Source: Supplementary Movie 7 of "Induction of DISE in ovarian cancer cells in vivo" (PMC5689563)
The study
The authors work with HeyA8 human ovarian cancer cells and small interfering RNAs (siRNAs) whose sequence comes from the CD95 ligand gene (CD95L). They test what these siRNAs do to a matching fluorescent reporter and to the cells themselves, in culture and in mouse xenografts.

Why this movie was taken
It is one of four combinations of two reporters and two siRNAs. The cells stably express a green Venus reporter linked to a short piece of CD95L in which the siL3 target site is mutated at 6 positions (siL3MUT sensor). They were transfected with siL3MUT, an siRNA carrying the same 6 changes, so it matches this sensor fully. The related figure gives 10 nM siRNA. Grey is phase contrast; green is Venus, the sensor signal. Confluency is used as a surrogate for viability. Single field, 0.67 x 0.67 mm, scale bar 100 µm; the printed clock runs from day 0 to day 6, with 26 frames (about 6 h apart, inferred from the frame count).

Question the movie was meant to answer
How do the green sensor signal, cell shape and cell coverage behave over six days when siRNA and sensor match but both carry the mutated sequence?

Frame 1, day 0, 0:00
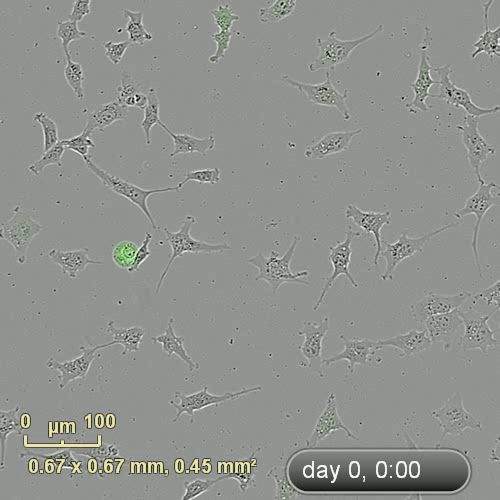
These HeyA8 ovarian cancer cells carry a built-in readout of RNA interference: they transcribe an mRNA encoding Venus, linked to a CD95L fragment with a mutated siL3 site. An siRNA guide strand loaded into Argonaute2 should pair fully with that site and cut the mRNA. Venus already made would then fade only as it is degraded or diluted by division. The movie asks whether siL3MUT silences its matching sensor, and whether the cells nevertheless keep growing. Other work links toxicity of CD95L-derived siRNAs to their sequence, including miRNA-like seed pairing with survival genes, so six changed bases could separate silencing from killing (PMC5655136).

At the start the culture is sparse, with a few dozen cells and ample bare substrate to grow into. Most cells are attached and spread, spindle-shaped or stellate, with long processes, some touching neighbours, as expected of a migratory, mesenchymal-like line. Venus is uneven: faint in many cells, clearer in a joined pair, and brightest in one round cell about 35 µm across, which holds roughly a third of all the signal. That cell has low contrast and lacks the bright phase rim of a thick, rounded mitotic cell, so it is more probably swelling or loosening its attachment than dividing. One frame cannot tell whether the dimness elsewhere reflects low expression or silencing already under way.

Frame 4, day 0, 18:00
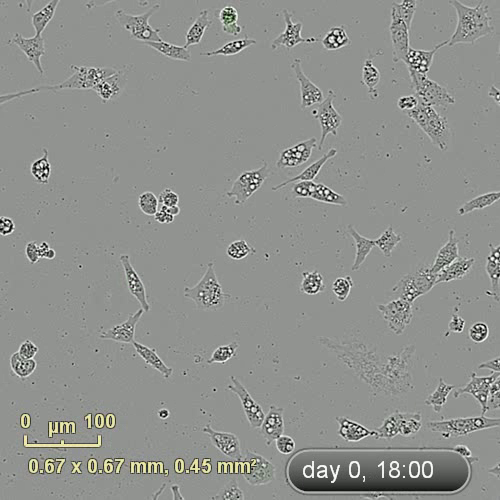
Over these 18 hours the culture comes under stress while losing most of its already weak Venus signal. Cells first contain scattered phase-bright vacuoles at 6 h, and by 18 h many are packed with them. Long processes have retracted, many cells are compact or round, and a few clusters of round bodies look like dying cells. Coverage has not grown. The timing suggests a response to transfection, perhaps swollen endosomes or lipid droplets after lipid-complex uptake. Companion cultures with the other sensor or with siL3 vacuolate on the same schedule, so neither target matching nor the siL3MUT sequence explains it, although a reagent-only culture is not shown.

Venus persists clearly in one vacuolated round cell and faintly in a few others. Leaving aside the brightest cell, the signal falls by about four fifths. Guide-directed mRNA cleavage plus decay of existing Venus fits this. Stressed cells may also make less protein, but the same sensor cells given non-matching siL3 vacuolate as heavily while their Venus roughly doubles.

The brightest cell did not divide. It widened from about 35 to 45 µm with its Venus nearly unchanged, surrounded a shrunken dense body at 12 h and was gone by 18 h, which fits a swelling death followed by detachment, so its loss should not be counted as silencing.

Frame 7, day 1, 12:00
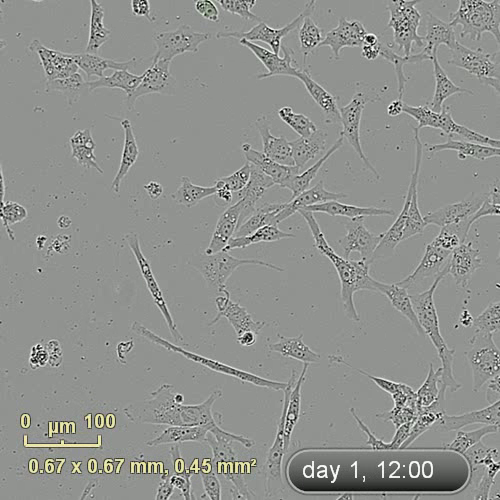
The surviving cells are recovering and beginning to colonise the substrate, and Venus stays off as they do. Over these 18 hours most cells lose their large vacuoles, flatten and push out long processes again. Many join into chains and loose clusters, and coverage rises clearly. More spread cells are present, so division probably contributes along with spreading and migration, though no mitosis was caught. The vacuolation was therefore largely reversible, which fits cells clearing the transfection load better than progressive killing. It does not exclude later toxicity, since death from CD95L-derived siRNAs takes days in other work.

Recovery also weakens my suggestion that stress was suppressing Venus synthesis: healthy-looking, spread cells remain dark, as continued guide-directed mRNA cleavage predicts. Clear signal persists mainly in one compact cell, perhaps poorly transfected or retaining old protein.

Not every cell recovered. Several round cells have shrunk into granular clusters, consistent with death in a minority.

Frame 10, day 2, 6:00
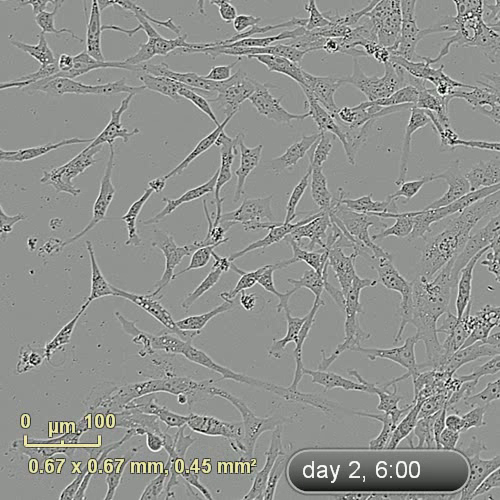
The culture has moved from recovery into proliferation while Venus silencing holds. Over these 18 hours spread cells become clearly more numerous, linking into a branched network, with the densest patches starting to layer and align. Division is now directly supported: at day 1, 18:00 one large round cell shows a dense central bar, very likely a metaphase plate, and it has gone from that spot by the next time point. Migration also matters, as cells reach into ground that was empty.

The last clearly Venus-positive cell, compact before, had elongated by 18:00 and then was no longer visible. It sat at the field's edge, so it may have crawled out rather than been silenced. Everywhere else the growing population stays dark, suggesting that loaded Argonaute2 still outpaces new reporter mRNA despite dilution by division.

A few cells remain heavily vacuolated, and granular remnants, probably dead cells, persist, some stuck to living neighbours. Death has not spread, so full target matching alone is not stopping growth so far.

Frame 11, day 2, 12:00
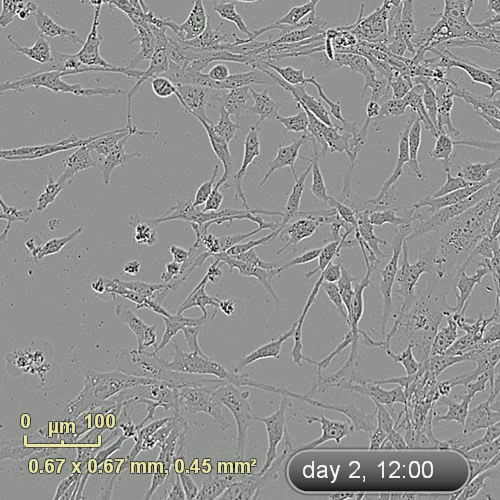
The HeyA8 population keeps dividing and migrating with its Venus sensor silenced, but a small fraction of cells still appears to be dying. Most spread cells change position or shape within these 6 hours, and processes that bridged the central gaps are replaced by new ones, so the network is a moving population rather than a fixed structure. One of two large, smooth round cells near the upper strands has two sharp, parallel bars across its middle, very probably chromosomes at metaphase or just separating in anaphase; the other is probably entering mitosis. Two compact cells lying side by side in the centre could be recent daughters, though their division was not caught. The open ground on the left remains largely unfilled, so any net gain in coverage is small.

Granular, blebbed bodies are now more conspicuous at the edge of that open area. Some are probably old remnants carried along by neighbours, but others may be newly dead cells, so my statement that death had not spread was too firm. No Venus is visible, consistent with continued silencing by siL3MUT.

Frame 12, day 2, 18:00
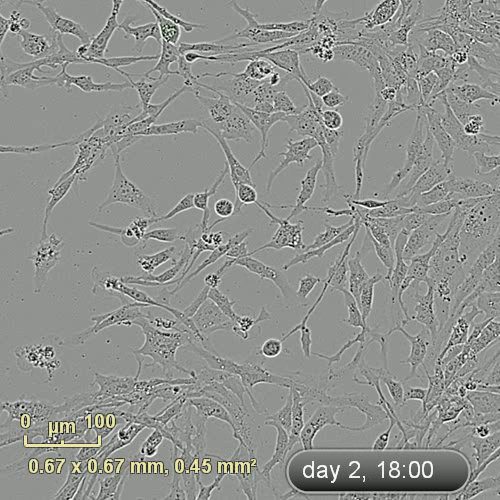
The HeyA8 cells are still dividing, and they are starting to close the open ground on the left. Four smooth, round cells now stand among the spread ones, with sharp edges and few processes. They are probably rounding up for mitosis, although no metaphase plate is clear. The two round cells of 6 hours ago are gone from their places, and two small, compact cells now lie together along a central strand. They could be new daughters, but I cannot trace their parent. Mitosis in these cells should take about an hour, so 6-hour sampling misses most divisions.

Spread cells also reach further into the left gap, and the right side is more continuous. Granular, blebbed bodies persist, and one swollen, vacuolated cell with a dark fragment beside it may be newly dying, so loss continues alongside growth.

Venus is faintly visible in one compact cell in the upper strands. Its thickness may reveal residual signal, or it may be escaping silencing or have crawled in. The others remain dark.

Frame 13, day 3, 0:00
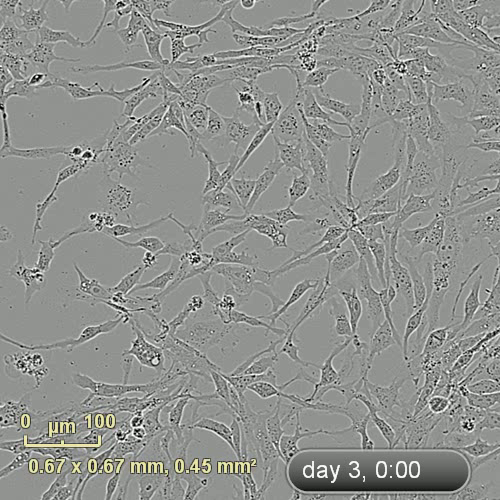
The four HeyA8 cells that rounded up 6 hours ago have very probably divided, and their progeny are helping to fill the field, where bare ground falls from about a quarter to 17%. None remains round in its place, no granular debris marks those sites, and more small, spread cells now stand there, some in adjoining pairs. Their return to a flattened shape fits mitotic exit and re-adhesion better than death, although the divisions fell between frames and migration also brings cells in. One new round cell, at lower right, is already in mitosis: a sharp central bar crosses it, very probably aligned chromosomes.

The swollen, vacuolated cell in the upper centre has meanwhile collapsed into a small, dark, granular body with its dark fragment still nearby, supporting my reading that it was dying. Other blebbed clusters persist, so loss continues but is outpaced by growth. The left side remains partly open.

The compact cell's faint Venus is no longer visible, which makes sustained escape from silencing less likely, unless that cell moved away or flattened enough to dim its signal.

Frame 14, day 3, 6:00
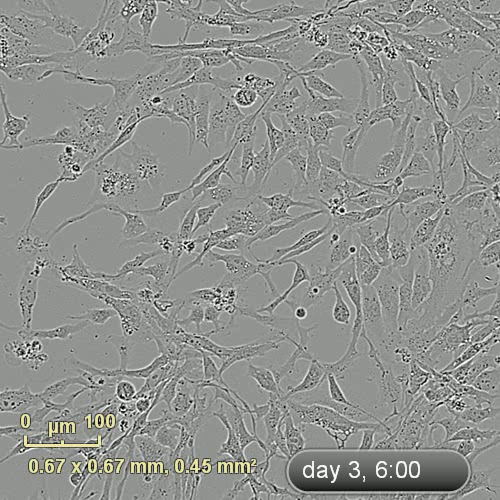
The HeyA8 cells are dividing and closing their gaps while some neighbours break up, and remnants of death look more conspicuous than in my last note. Two large, smooth round cells, one upper centre and one lower left, each carry a dark central bar, very probably chromosomes aligned at metaphase. The bar-bearing cell at lower right has gone from its place, as expected after division, but I cannot identify its daughters. Bare ground shrinks from about 17% to 12% of the field and is split into smaller gaps, so division and spreading still outpace loss.

The granular bodies in the lower centre have given way to a larger, coarsely blebbed cluster, either because separate remnants were pulled together by moving neighbours or because another cell has broken up. Several small, dense spheres have also appeared in the right-centre gaps, probably apoptotic bodies or shrunken cells, since they are too small for typical mitotic cells. On the left, thin, spread cells carry coarser vesicles than before, which could mean stress or settled debris. No Venus is visible, consistent with continued silencing.

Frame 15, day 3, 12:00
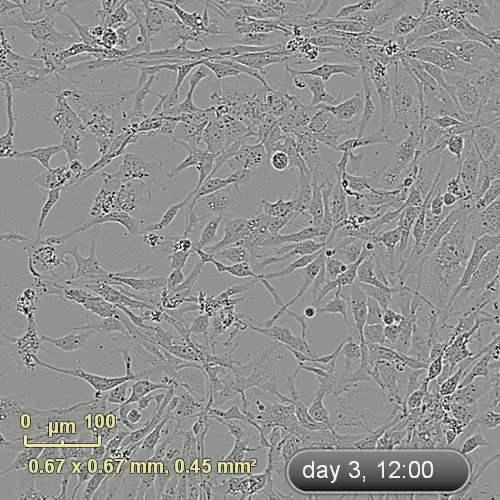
The HeyA8 cells are mostly rearranging over these 6 hours, with little net gain in coverage. In the lower right, spread cells move into one open patch while another shifts further down. There, a very thin, granule-speckled cell sheet seems to replace a cell with a coarsely vacuolated edge. That cell may have flattened and recovered, or been overrun by a neighbour.

The small, dense spheres in the right centre remain similar in number and size and shift only modestly, probably carried by moving cells. They behave like inert remnants, so my reading of more active death was too strong. Some loss may continue: a new compact body with an adjoining fragment has appeared among healthy-looking spread cells. The lower-centre debris has spread into looser, irregular clumps, probably pulled apart by migrating neighbours.

The upper-centre round cell is gone from its place, and a new smooth round cell stands in the centre, so division probably continues. No Venus is visible, consistent with sustained silencing.

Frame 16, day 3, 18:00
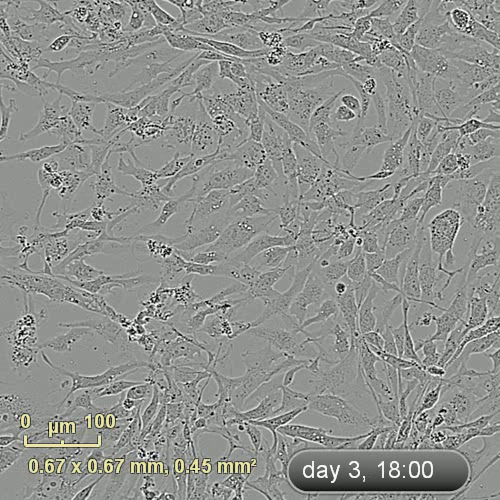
The HeyA8 cells close about half of their remaining bare ground through division and migration, from about 11% to 5% of the field, filling the central gaps while the left side stays partly open. Spread cells now occupy the ground around one of the small, dense spheres, which has shifted with its companions, supporting my view that they are inert remnants.

The best sign of recent division is a pair of smooth, compact cells lying side by side in the upper right, where only spread cells stood 6 hours ago. They are probably daughters not yet flattened. The round cell in the centre is also gone without debris at its place, as expected after mitosis.

On the right, a very large, granular cell has thickened and narrowed, trailing a branched process. It may be the broad, thin cell seen nearby before, now retracting, through either migration or stress. Debris clumps in the lower centre look denser and more extensive, from aggregation or further death.

No Venus is visible, so silencing appears to hold.

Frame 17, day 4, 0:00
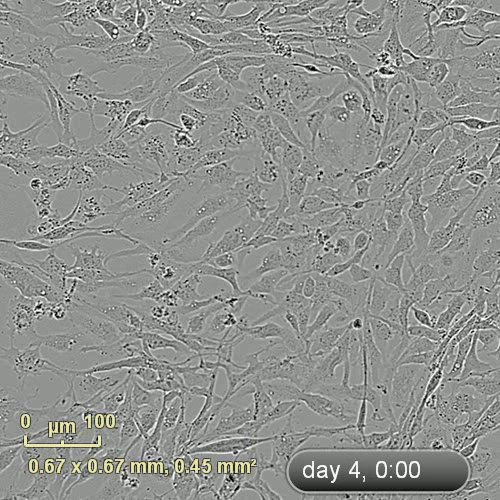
The HeyA8 cells fill most of the ground that was still open, with bare substrate falling from about 5% to 2.5% of the field, a smaller gain than in the last interval because little space is left. Spread cells now cross much of the left side, and smaller cells subdivide ground in the lower centre that was open or held by a few broad, thin ones. Division and migration probably both contribute. One cell there has drawn out into a very thin, bipolar shape, and cells at lower right align into a tight bundle, as expected when motile, elongated cells become crowded.

The debris clumps in the lower centre have shrunk and broken up among spread cells, so remnants are being dispersed, detached or perhaps engulfed faster than new ones form there. The very large granular cell on the right has left its place without obvious wreckage; it may have respread, moved or detached.

The upper-right pair, which I called probable daughters, remains together and has lost its bright phase edges, so both cells are thinner and probably starting to flatten. Each has gained bright vesicles, which could mean mild stress. No Venus is visible, so silencing appears to persist as the population expands.

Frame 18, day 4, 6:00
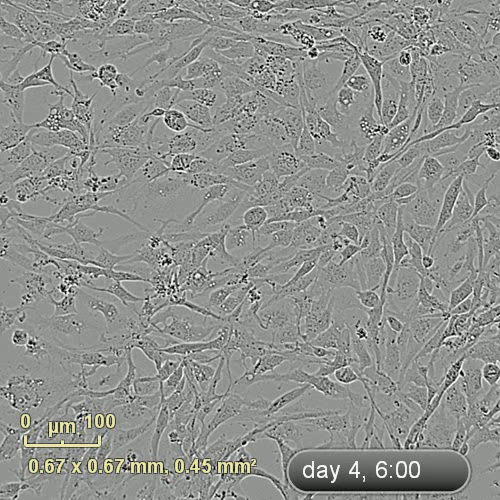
The HeyA8 cells keep remodelling a nearly continuous layer while dividing, with scattered stress but little net gain in coverage. At the right edge, a round cell shows a sharp bar, very probably chromosomes at metaphase, and the new large, smooth round cell near the centre may be entering mitosis. In the upper right, one cell now stretches a long process between its neighbours, and the thin bipolar cell of the last note has left its place or changed shape.

The upper-right pair of probable daughters has shifted slightly and stays compact, but neither cell has fragmented and their bright vesicles are fewer, so slow respreading fits better than early death. Nearby, one cell's vacuoles have enlarged, and a cluster of coarse vesicles beside it may be a newly dying cell or moved debris. Granular material in the left centre has also become denser, so debris is no longer simply clearing; aggregation or fresh death could explain this.

No Venus is visible, consistent with silencing persisting beyond four days.

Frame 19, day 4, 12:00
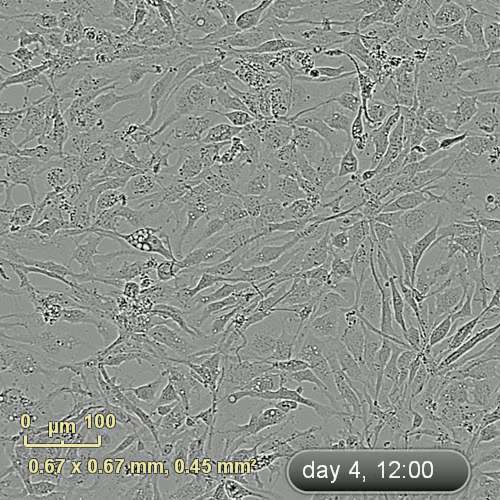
The HeyA8 layer is reorganising more than it is gaining cover, and division probably continues. At the lower right, spindle cells now point radially toward a small granular node, where a looser convergence stood slightly higher 6 hours ago. Their narrowed bodies and straight processes suggest they are pulling on shared contacts or matrix, though crowding and migration alone could align them.

The metaphase cell at the right edge and the large round central cell are gone without clear wreckage, as expected after mitosis, though their daughters cannot be identified.

The upper-right pair has very probably respread: two flat, low-contrast cells, each with a bright vesicle, now lie about where the compact pair stood. Beside them, narrow, granular cells with thin processes have appeared where a neighbour had stretched out, so stress there probably concerns other cells. In the left centre, one attached cell is filled with large vacuoles, so stress still arises in individual cells. Granular debris persists. No Venus is visible, consistent with continued silencing.

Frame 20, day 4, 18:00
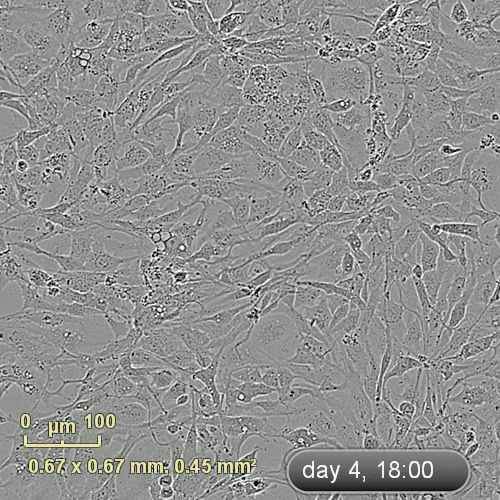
Individual HeyA8 cells are breaking down inside a layer that otherwise stays intact and motile. In the upper right, the narrow, granular cells of the last note have become a beaded string of granules ending in a small, dense body, with little continuous cell outline left. This fits fragmentation of dying cells better than recovery. Spread, vesicle-bearing cells still lie beside the string where the probable daughter pair respread, so that pair has apparently survived. The heavily vacuolated cell in the left centre has lost its spindle outline; a few larger, clear vacuoles now lie there beside a patch of coarse granules. Vacuole fusion in a cell that has flattened and death of that cell are both possible. Similar vacuoles appear in the upper left.

Neighbouring spread cells keep repositioning around the remnants. At lower right, cells still radiate from a small granular node at nearly the same place, although the cells forming the array have changed, which favours a lasting shared contact or matrix focus over chance alignment. In the lower centre, one very broad, thin cell is now clearly outlined. Coverage barely changes, and no Venus is visible, consistent with continued silencing.

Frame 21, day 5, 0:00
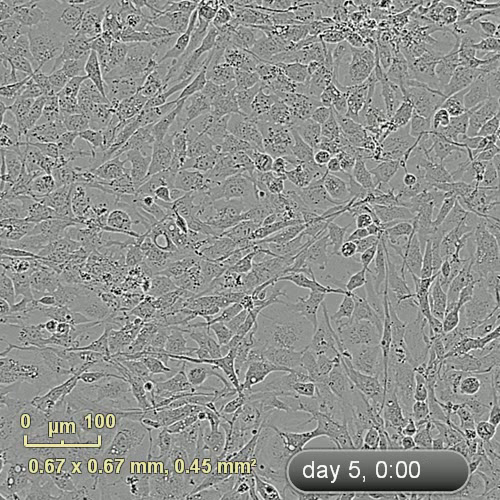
The HeyA8 cells are dividing visibly within a crowded layer on day 5, so the losses of the last interval have not stopped proliferation. Across the centre and right, spread cells have given way to several round cells, some in adjoining pairs. One central round cell contains parallel bar-like densities, probably chromosomes at metaphase or separating in anaphase. Its smaller neighbours could be new daughters, but I cannot trace their parents. Not all rounding need be mitotic: one cell at right centre is packed with coarse granules and vesicles, so stress or early death is also possible.

The coarse granular patch in the upper centre has resolved into separate, outlined cells carrying granules, so at least part of it was probably intracellular vesicles or engulfed debris. In the left centre, one large vacuole lies where smaller ones were, suggesting fusion or swelling. Net coverage changes little, since the layer was already nearly continuous. No Venus is visible, consistent with silencing persisting through continued division.

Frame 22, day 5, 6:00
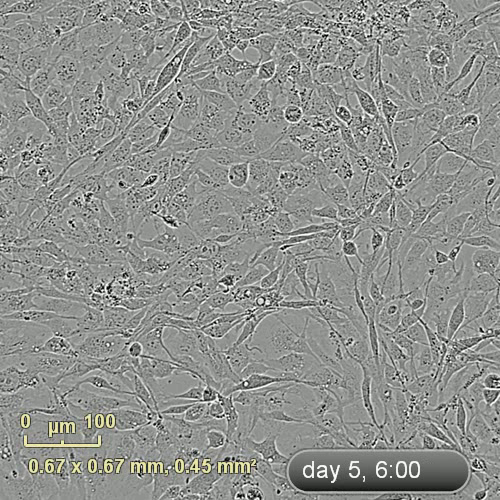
The HeyA8 cells that rounded up 6 hours ago have mostly re-entered the layer, and others are now rounding, so proliferation continues on day 5. Spread, flattened cells occupy the centre where the round group stood, without a matching pile of debris, which fits mitotic exit better than death, though I cannot follow individual daughters. New round cells stand nearby, and one in the upper centre holds a bar-like density, probably aligned chromosomes.

At right centre, a compact cell with thin processes and fewer coarse granules occupies the site of the granule-packed round cell. If it is the same cell, early death is less likely than I suggested.

Stress and debris persist: the large left-centre vacuole has gone, by collapse or movement, while coarse granules have gathered in the lower right and near the upper-centre round cells. These may be intracellular vesicles or remnants. Coverage barely changes, and no Venus is visible, consistent with continued silencing.

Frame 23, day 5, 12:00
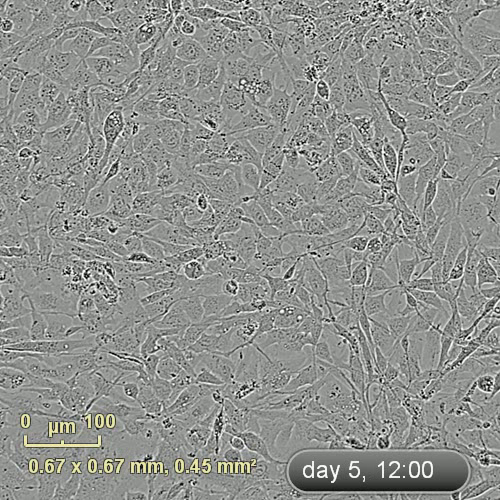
The HeyA8 cells complete another round of probable divisions and reshuffle their crowded layer, with little net gain in coverage. The upper-centre cell with the bar-like density and the large, smooth round cell below it have both left their places. Spread cells now lie there without fresh wreckage, which fits mitotic exit, although no daughters can be traced. Fewer large, smooth round cells stand out now, but at this sampling that need not mean slower division.

The long diagonal bundle of spindle cells in the upper left has largely broken up, and the parallel spindles right of centre have also dispersed. As with the earlier radial array, alignment here seems to be a passing product of migration and crowding.

Stress remains local. A cluster of bright vacuoles has appeared in the upper centre, probably in one stressed or dying cell, and a granular body nearby abuts a compact cell. Two adjoining compact cells at right centre carry vesicles, so they could be daughters or stressed cells. The left-centre granular clump persists, shifted slightly. No Venus is visible, consistent with continued silencing.

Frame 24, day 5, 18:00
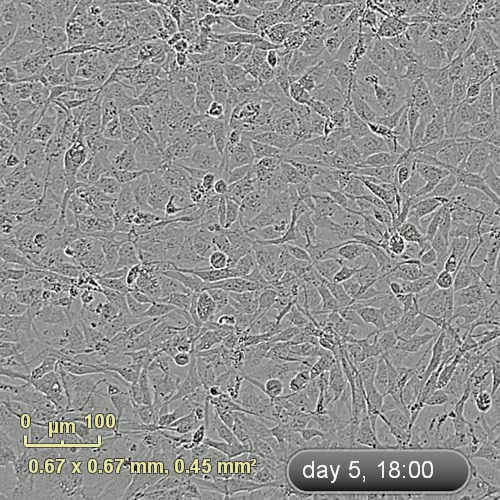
The HeyA8 cells are clearly still dividing late on day 5, despite nearly continuous cover and lasting sensor silencing. The best evidence is a smooth, round cell near the centre with a sharp diagonal bar across it, very probably chromosomes aligned at metaphase. Just above it, two small, smooth round cells lie almost side by side and could be recent daughters, though a granular clump touches them. Several other smooth round cells may also be mitotic; the coarsely granular one at right centre could instead be stressed.

The upper-centre cluster of bright vacuoles has gone, and an outlined cell with coarse, irregular granules lies just below. If it is the same cell, its vacuoles have collapsed or condensed without the cell breaking up, so death is less certain. The left-centre granular clump has loosened into scattered vesicles, probably dispersed by moving neighbours, while a beaded strand in the upper right may be a degenerating process or debris.

Coverage barely changes, and no Venus is visible, consistent with continued silencing.

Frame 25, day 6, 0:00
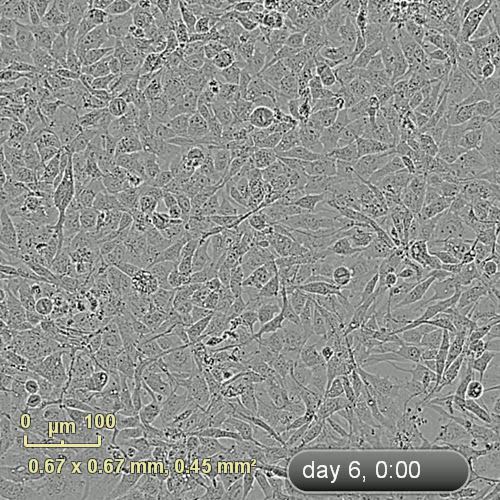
The HeyA8 cells end the movie in vigorous division, with the matching sensor silenced. At least three round cells, in the upper left, upper centre and right of centre, each hold a sharp bar, very probably chromosomes at metaphase. Two small, smooth round cells touching at lower left each contain one condensed bar, the two lying roughly parallel, as expected of daughters in telophase. The central metaphase cell of 6 hours ago has given way to spread cells without fresh wreckage, as expected after mitosis.

The layer is not static: at lower right, cells have narrowed into spindles, and broad, very thin, faintly outlined cells lie between them, so cover is still essentially continuous there. A coarsely granular round cell remains near there, too long for ordinary mitosis, so it is probably stressed or dying. A new vesicle-packed cell left of centre also suggests stress.

No Venus is visible. Over six days, full target matching has accompanied lasting sensor loss without halting growth. In companion cultures the same sensor brightens steadily with non-matching siL3, which also leaves about a third of the ground bare, so silencing is separable from killing. A mild slowing by siL3MUT itself remains possible without a reagent-only culture.

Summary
HeyA8 cells transcribe a Venus mRNA carrying the mutated CD95L site. siL3MUT, loaded into Argonaute2, should pair fully with that site and cut the mRNA, leaving existing Venus to decay and dilute. At day 0, 0:00 Venus was uneven: weak in many cells and strong in one round cell that swelled, kept its signal and disappeared, probably by death. By 18:00 the remaining signal had fallen by about four fifths while cells retracted, rounded and filled with vacuoles, probably a transfection response. By day 1, 12:00 survivors had respread and stayed dark, so stress alone poorly explains the loss. Division and migration then built a network by day 2 and a nearly continuous layer by day 4, when only about 2–3% of the field was bare. Venus was last seen, faintly, in one compact cell at day 2, 18:00. Cells kept dividing: probable metaphase plates appeared from day 1, 18:00 through day 6, 0:00, when at least three were present at once. A minority became vacuolated or fragmented throughout, but growth outpaced loss.

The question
The movie answers this clearly as description, and its companions supply much of the control. Venus fell from patchy at day 0, 0:00 to nearly absent by day 0, 18:00, and none was visible from day 3, 0:00 to day 6, 0:00. Cell shape went from spread to vacuolated and compact, then back to spread and spindle-like by day 1, 12:00. Coverage stalled on day 0, rose strongly through day 4 and stayed essentially complete to day 6. The same sensor cells given siL3, which does not match, instead brightened more than fiftyfold on the displayed scale, so the loss here depends on matching. siL3MUT also let the wild-type-sensor culture fill its field, whereas siL3 left about a third to a half of the ground bare at day 6 on either sensor. Toxicity therefore follows the siRNA sequence, not cleavage of the matched sensor. With one field per condition and no reagent-only culture, a mild slowing by siL3MUT cannot be excluded, and cleavage itself was not measured.

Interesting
First, the early vacuolation largely reversed between day 0, 18:00 and day 1, 12:00. It appears on the same schedule in all four sensor and siRNA combinations, so it is not caused by target matching or by one siRNA sequence. In related work from this system, HeyA8 cells received a lipid reagent and fresh medium the next day (PMC5655136), so uptake and then removal of the reagent could explain both phases. I am confident of the reversal and less so of the cause. Reagent-only cells with LAMP1 and neutral-lipid dyes would test it.

Second, Venus stayed off while cell number rose several-fold, although division should dilute the siRNA. Long-lived loaded Argonaute2 or an endosomal siRNA depot could explain this. Weak starting expression is a poor explanation, because the same sensor, similarly dim at the start, becomes bright without a matching siRNA. siL3MUT is reported to be nontoxic and to compete with siL3, as expected if it enters the silencing complex (PMC5655136). I am confident no signal returned, but unsure what sustains silencing. Ago2 pulldown with siRNA quantification per cell, reporter mRNA measurement and longer imaging would distinguish these.

Third, granular remnants dispersed among living cells, and by day 5, 0:00 part of a granular patch lay within outlined cells. Neighbours may be engulfing dead cells, though their own vesicles could look the same; my confidence is low. Pre-labelled apoptotic cells with a pH-sensitive dye, filmed every few minutes, would decide.

